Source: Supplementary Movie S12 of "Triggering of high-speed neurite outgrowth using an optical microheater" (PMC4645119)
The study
The authors focus a 1,455-nm infrared laser, which water absorbs, near cultured rat hippocampal neurons to warm them locally and reversibly, and test how neurites respond and what part calcium, the cytoskeleton and motor proteins play.

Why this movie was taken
It is a drug condition to be compared with an untreated cell and a cytochalasin D-treated cell. The neuron, about 4 days in culture, is in 30 µg/mL colchicine (microtubule depolymerizer) plus 20 µM taxol (microtubule stabilizer). Green is tubulin-GFP (microtubules); magenta is CellMask (cell membrane). Single merged confocal view of a growth cone. Clock is min:s, from -00:29 to 01:31, 202 frames, so about 0.6 s apart; heating should start at 0 and last about 60 s. In the companion movies a yellow circle marks the heat source, base temperature is 36 °C, laser power 22 mW and scale bar 10 µm; these are probably the same here, but the caption available is cut short.

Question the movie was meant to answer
With microtubule-targeting drugs present, what do the cell membrane and the tubulin signal of the growth cone do before, during and after local heating?

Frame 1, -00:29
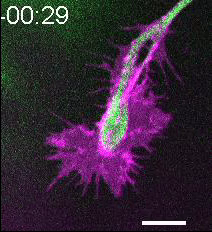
This growth cone, the motile tip of a neurite from a hippocampal neuron, is still spread and unheated. Normally, bundled microtubules support the shaft and carry motor-driven cargo into the central domain, while actin builds the lamellipodia and filopodia around it. Actin polymerizes at the edge and flows rearward under myosin pull, and single dynamic microtubules probe outward against that flow.

That division is clear here: tubulin-GFP runs down the shaft and ends in a blunt bulb, brighter along its sides as if the bundle splays or loops. The CellMask-labelled membrane extends well beyond it as a broad, thin veil fringed with filopodia. More filopodia line the shaft, and a membrane-rich, tubulin-poor strand runs beside the main bundle. Little tubulin is detectable in the veil, which fits drug-suppressed microtubule dynamics, but untreated cones also hold most microtubules centrally and single ones could be lost in the noise. The surviving bundle suggests that taxol, or inherent microtubule stability, is offsetting colchicine; a single frame cannot show dynamics.

Heating will test whether the cone's response needs dynamic microtubules. If membrane and tubulin still move with turnover suppressed, actomyosin or motors acting on existing microtubules become likelier drivers.

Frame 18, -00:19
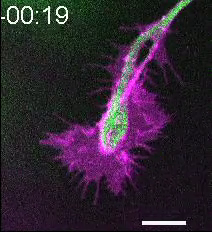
The growth cone is remodelling its edge while its microtubule core stays put, all before heating, and on balance it is already losing veil. CellMask shows the outline changing on opposite schedules at different sites. A long filopodium on the leading side shortens and vanishes within about five seconds, and the margin around it and at the distal lobe withdraws by about 1 µm (if the bar is 10 µm). Meanwhile the side lobe pushes out a pointed tip by roughly 1 µm and one distal filopodium lengthens. Beside the shaft, the spiky veil fills in and its margin becomes smoother. Overall the spread area falls by about 6% in ten seconds.

This mix of local gain and loss is what actin assembly competing with retrograde flow would probably produce, with flow slightly ahead, though actin is not labelled. The lost filopodium went fast enough that it may have folded or lifted out of the focal plane, not just depolymerized.

The tubulin-GFP bulb keeps its position and blunt end; its internal speckle changes no more than the noise. Baseline edge motility therefore persists without visible microtubule advance, and any heating response must exceed this patchy, seconds-scale turnover.

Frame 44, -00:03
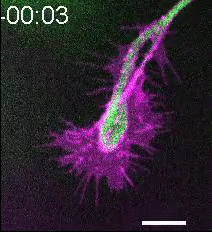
The growth cone is shifting from veil to spikes before any heat arrives: its lamellipodium keeps drawing back while its filopodia stay out. CellMask shows the spread area falling by a further 6% or so. The lobe beside the bulb loses roughly 1 µm of margin (if the bar is 10 µm), and the side lobe becomes notched, with thin filopodia left projecting from both. Brighter ribs now run inward through the veil. The distal filopodia persist, one lengthening by nearly 2 µm, and the side lobe's tip now carries a slender filopodium, so this is not wholesale collapse.

Probably, assembly of the branched actin network at the edge has slowed while rearward flow continues, exposing bundled actin that turns over more slowly. The margin moves at less than 0.1 µm/s, which rearward flow could supply if edge assembly lags only slightly. Spontaneous cycling, drug-altered Rho signalling or light stress could each tip this balance.

The tubulin-GFP bulb still does not move, so the veil retracts without the microtubule core following. Because this retraction precedes heating, further withdrawal after time zero cannot be credited to heat unless it clearly accelerates.

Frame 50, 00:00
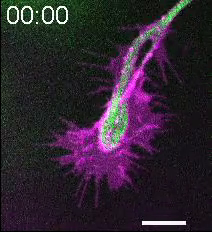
The growth cone reaches the nominal start of heating with its core unchanged and its edge still mildly retracting. No heat-source marker is visible yet, so this is best treated as the last baseline state. CellMask shows the side lobe's fingers drawing in by up to about 1 µm and the veil beside the bulb keeping its notched, ribbed margin. The two distal filopodia stay extended, shifting only slightly. This slow continuation fits the imbalance suggested earlier, with retrograde flow slightly outpacing edge assembly, and shows no sudden contraction.

The tubulin-GFP bulb stays in place. A small tubulin-poor, CellMask-rich patch near its end persists throughout the interval, so not all of the bulb's internal texture is noise. Microtubules probably splay or loop around a pocket of membrane, perhaps organelles or internalized dye, though confocal overlap with the surface membrane could look similar. A heat response should now appear as faster membrane withdrawal, or as movement of this so far stationary core.

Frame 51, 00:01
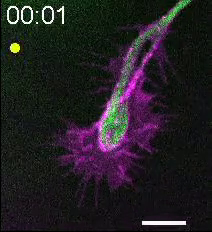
The growth cone is now being warmed, but in this first second its architecture holds. The heat-source marker has appeared beyond the side-lobe flank, about 15 µm from the nearest shaft filopodia and 25-30 µm from the bulb (if the bar is 10 µm). Heat diffuses through water over such distances in milliseconds, so the whole cone should already sit in a shallow temperature gradient. Any later delay would therefore reflect the cell's own signalling or mechanics.

Both labels dim abruptly and together: CellMask by about a fifth to a third in shaft, bulb, veil and filopodia alike, tubulin-GFP by about a sixth in the bulb and a fifth in the shaft. A loss this fast and this widespread is thermal quenching of the fluorophores, which the same study reports for EB1-GFP, and not loss of membrane or microtubules. The two distal filopodia, the notched veil and the flanking strand keep their positions; the side lobe's fainter tips cannot be scored as retraction. The tubulin-GFP bulb and its tubulin-poor pocket also stay put, showing no immediate contraction or microtubule sliding. Actomyosin or motor activity may be speeding up, but no displacement shows it yet.

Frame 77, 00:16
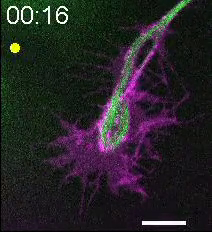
Warmed for 15 s, the growth cone is pushing its edge out on all sides, reversing the slow shrinkage before heating, while its microtubule bulb stays behind. CellMask shows the notched lobe beside the bulb drawing into a thick arm that gains roughly 4 µm (if the bar is 10 µm) within about 6 s, with a fine filopodium reaching several micrometres beyond it. A long shaft filopodium on that flank extends about 4 µm in the same seconds and meets a thin strand from the arm. The distal lobe sends out a pointed tip, and the side-lobe fingers facing the heat lengthen by 2-4 µm.

Veil is gained and lost together. A rounded flap appears between side lobe and bulb within a second of warming and flattens away by about 00:11; so sudden a flap is probably a lifted ruffle entering focus, not only new growth. Between arm and distal lobe the veil opens into gaps crossed by thin strands.

Probably, warming speeds actin assembly in filopodial bundles while myosin or flow clears the sheet between them. Because both the near and far flanks extend, this is not growth toward the source.

No tubulin-GFP track enters the arm beyond a faint haze that follows the membrane everywhere. The bulb's end does not move, so this early response needs no visible microtubule advance.

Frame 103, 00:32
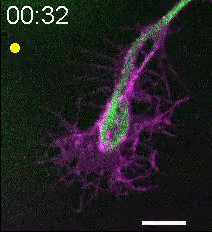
The heated growth cone is shifting from pushing outward to dismantling its veil, leaving a lattice of membrane strands. CellMask shows gaps opening around the distal lobe by about 00:19-00:22, then widening and multiplying through the side lobe by 00:26. Many gaps are ringed by membrane, so margin withdrawal alone cannot explain them. Probably, the thin actin sheet is contracting or disassembling between stiffer bundles, which persist as ribs or adhesive retraction fibers. Drug-altered Rho-myosin activity could add tension. Membrane dropping out of focus could exaggerate gaps, but the strands and bulb remain sharp.

Thin processes still advance while the sheet is lost. On the side facing the heat, a filopodium grows from the side lobe by about 5 µm (if the bar is 10 µm) over roughly 15 s and reaches the tip of a shaft filopodium, forming an arch. On the far side, the thick arm draws back, and the strand already joining it to the long shaft filopodium brightens and becomes its main course; the arm's older fine tip becomes hard to follow. One of the two distal filopodia shortens.

The tubulin-GFP bulb keeps its end position and tubulin-poor pocket. Veil breakdown therefore needs no detectable withdrawal of the microtubule core.

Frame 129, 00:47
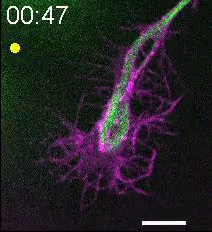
The heated growth cone has slowed its dismantling and is reorganizing what remains: its veil is now a mesh of rounded gaps, and its strands bend and join more than they advance. In the distal lobe, CellMask-labelled pieces that looked separate become one continuous hook by about 00:40, then hold. Strands may have fused or zippered together, or a single filopodium may have settled into focus. The two distal filopodia lean together until their tips appear to touch, closing a long gap by about 00:47. The arm's tip pulls back about 1-2 µm (if the bar is 10 µm), and the fine filopodium beyond its older branch curls and is lost by about 00:45, so its earlier advance has stalled under continued warming.

In the side lobe, gap borders become rounder and clearer, probably as membrane and cortical tension smooths the remaining strands around adhesive anchors. Veil persists just beyond the bulb, so the cone has not collapsed.

The tubulin-GFP bulb holds its end and hollow form, and its brightness stays steady while the background toward the heat source rises. Peripheral remodelling still proceeds without visible movement or loss of the microtubule core.

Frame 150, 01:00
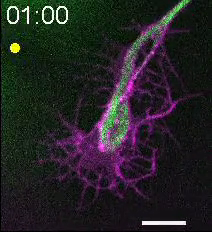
At the end of its minute of warming, the growth cone holds out fine filopodia from a tensioned membrane scaffold and does not rebuild its veil. CellMask shows a thin process reaching roughly 4-5 µm beyond the arm's former tip (if the bar is 10 µm). Most of it becomes visible within about a second, at 00:51-00:52, which is faster than actin assembly is likely to push a tip. Much of it therefore probably swung or settled into focus, with slower extension afterwards. A filopodium below the arm lengthens by 2-3 µm at about 00:55, and a shaft filopodium near the top by about 2 µm.

The arm now bends sharply where a long shaft filopodium meets it, and the distal hook straightens into segments joined at a corner. Adhesive anchors or strand-to-strand contacts under tension could produce both shapes. Some side-lobe rings open into separate fingers, perhaps as thin bridges break or retract, though the dimmed membrane signal makes faint bridges hard to score.

The tubulin-GFP bulb keeps its end and hollow, loop-like form, and no tubulin is detectable in the new process. The heat-source marker remains, so recovery is still untested.

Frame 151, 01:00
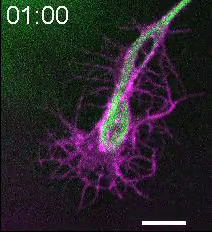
The growth cone has just been released from heating: the heat-source marker is gone, and within about a second its scaffold has not relaxed or refilled. The arm keeps its sharp bend and far process, the distal hook stays linked and the tubulin-GFP bulb does not move. Water at this scale cools in milliseconds, so the remodelled shape is not held up by heat itself; actin bundles, adhesions and tension probably maintain it.

CellMask brightens at once by about 15-20% in shaft, bulb, arm, filopodia and side lobe alike. Tubulin-GFP brightens by about 15% in the bulb and shaft. This is far too fast and widespread for regrowth, and it mirrors the dimming at onset, so it reports cooler, less quenched fluorophores. Tubulin-GFP in the bulb stops about 12% short of its preheating level; slow bleaching, already visible before heating, would account for a loss of that size without microtubule disassembly.

Faint side-lobe links are easier to see again, so gaps there looked wider under the dimmed signal than they were. Real recovery of the veil should take seconds.

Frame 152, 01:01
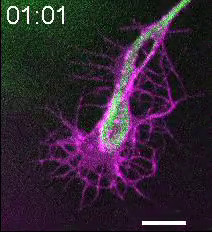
The growth cone has not visibly changed its architecture in this first second or so of cooling. The arm stays bent, the distal hook stays linked, and the tubulin-GFP bulb keeps its end and hollow form. Tension and adhesion in the remodelled scaffold have therefore not visibly relaxed, and the veil has not begun to refill its gaps.

CellMask brightens by a further 5-20% in filopodia, side lobe, shaft and bulb, all along their existing paths, while tubulin-GFP holds the level it reached just before. The membrane signal then stops rising, so this is the second half of the release from thermal quenching and not growth. The two labels probably recover in different steps because the membrane exposure spanned the moment the laser switched off; a small lag in cooling is possible too.

The far process beyond the arm's bend brightens least, and its tip is harder to follow. It may have tilted slightly out of focus, so I would not call it retraction yet. Lasting lengthening or gap filling would be needed to show recovery.

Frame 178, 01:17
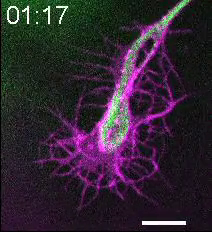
In the first 16 s of cooling, the growth cone keeps turning over its filopodia but does not rebuild its veil. The far process beyond the arm's bend is clear again along its old path by about 01:06, confirming that its earlier fading was not lasting retraction. From about 01:12 CellMask then shows it shortening by roughly 3-4 µm (if the bar is 10 µm), while the arm stays bent and anchored. The filopodium below the arm loses 2-3 µm in the same seconds. Meanwhile a distal filopodium gains 2-3 µm, and a faint new one appears from the corner of the distal hook.

Growth and loss are again patchy, much as before heating, although two neighbours on the arm withdraw together. Probably actin bundles still assemble and retract, while tension, adhesions and strand-to-strand contacts hold the lattice open: the distal strands already joined at their tips stay joined. Slow recovery of branched actin could also explain the missing veil.

The tubulin-GFP bulb keeps its end and hollow form, so neither heating nor release has visibly moved the drug-treated microtubule core.

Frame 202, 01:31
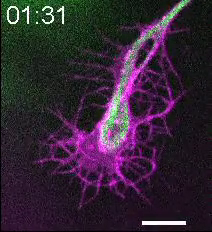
The growth cone is beginning to restore some sheet-like membrane near its core, about half a minute after cooling, while its outer lattice stays open. CellMask becomes slightly stronger and more even just beyond the bulb, where narrow gaps between ribs gradually fill; the total spread area hardly changes. Probably, branched actin is rebuilding a thin lamella between existing bundles. The image softens slightly in the same seconds, so a small focus change could account for part of it.

Farther out, turnover remains patchy. The distal filopodium retracts by about 1-2 µm (if the bar is 10 µm), and the distal hook's sharp corner rounds as a strand bridges its inner side, suggesting that tension is redistributing. The arm keeps its bend, and its far process now ends near the neighbouring long shaft filopodium, perhaps in contact.

The tubulin-GFP bulb keeps its end, its pocket and its brightness. With both drugs present, the membrane therefore remodels during heating and only partly recovers here, without visible microtubule advance or withdrawal. Actomyosin is the likelier driver, but the drugs' own effects and spontaneous motility remain unseparated.

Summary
A growth cone balances actin assembly at its edge against rearward flow and myosin pull, while bundled microtubules support its core. Here, in colchicine plus taxol, CellMask shows a broad veil with filopodia around a blunt tubulin-GFP bulb at -00:29. Before heating, the edge turned over patchily and the spread area shrank steadily, by about 14%, leaving spikes. Heating began at about 00:01 and reversed this within seconds: by 00:16 the cone had pushed out an arm by roughly 4 µm (if the bar is 10 µm) on the side away from the source, and fingers by 2-4 µm on the side facing it. From about 00:19 its veil opened into gaps, leaving a lattice of strands by 00:32-00:47, while filopodia still grew, met and joined. After heating stopped at about 01:00, filopodia kept growing and shrinking, and a little sheet refilled near the bulb, but the outer lattice persisted to 01:31. Probably, actin bundles, adhesions and tension shaped it. The end of the microtubule core moved by less than about 0.3 µm throughout.

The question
Largely answered for this cell. Before heating (-00:29 to 00:00), the membrane remodels and its veil slowly retracts; during heating (00:01-01:00), the edge first spreads and sends out processes, then the veil becomes a lattice; afterwards (01:00-01:31), recovery is slight. The tubulin-GFP bulb keeps its end; compare 00:00, 00:32, 01:00 and 01:31. Its dimming under heat and rebound at switch-off are thermal quenching, not disassembly. In the untreated companion, heating also spreads the cone and then opens gaps, but there the tubulin front advances by roughly 7 µm into the growing processes by the end of heating. Membrane remodelling therefore needs no visible microtubule advance, the drugs probably block that advance, and actomyosin is a likelier driver, though actin is unlabelled. The switch from shrinking to spreading at onset makes heat the likely trigger, but each condition is one cell without an unheated control, and faint single microtubules could be missed.

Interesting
First, the veil breaks into ringed gaps some 20 s after warming starts and stays open 30 s after it ends. Warming may tip the cone from branched towards bundled actin, or raise myosin tension. In other cells, both microtubule depolymerization (PMC7399486) and taxanes (PMC13751295) release GEF-H1 and activate Rho, so both drugs could add to this. Gaps also open in the untreated companion, so the drugs are not required. The opening is clear, its cause a guess. Lifeact-type actin imaging with blebbistatin, Arp2/3 or ROCK inhibitors, plus unheated drug controls, would separate these.

Second, the cone's own processes meet and stay joined: the arm bends sharply where a shaft filopodium meets it, an arch links the side lobe to another, and two distal filopodia join at their tips. All persist after cooling. Such contacts may anchor the lattice; I am moderately sure of the contacts, less of the force. Adhesion labels and laser cutting of one strand would test it.

Third, the bulb encloses a lasting tubulin-poor, CellMask-rich pocket, perhaps organelles inside looped microtubules, which form in other growth cones remodelled by Wnt (PMC4529215). The pocket is fairly certain, its content unknown. Super-resolution tubulin imaging with organelle markers, with and without drugs, would resolve it.

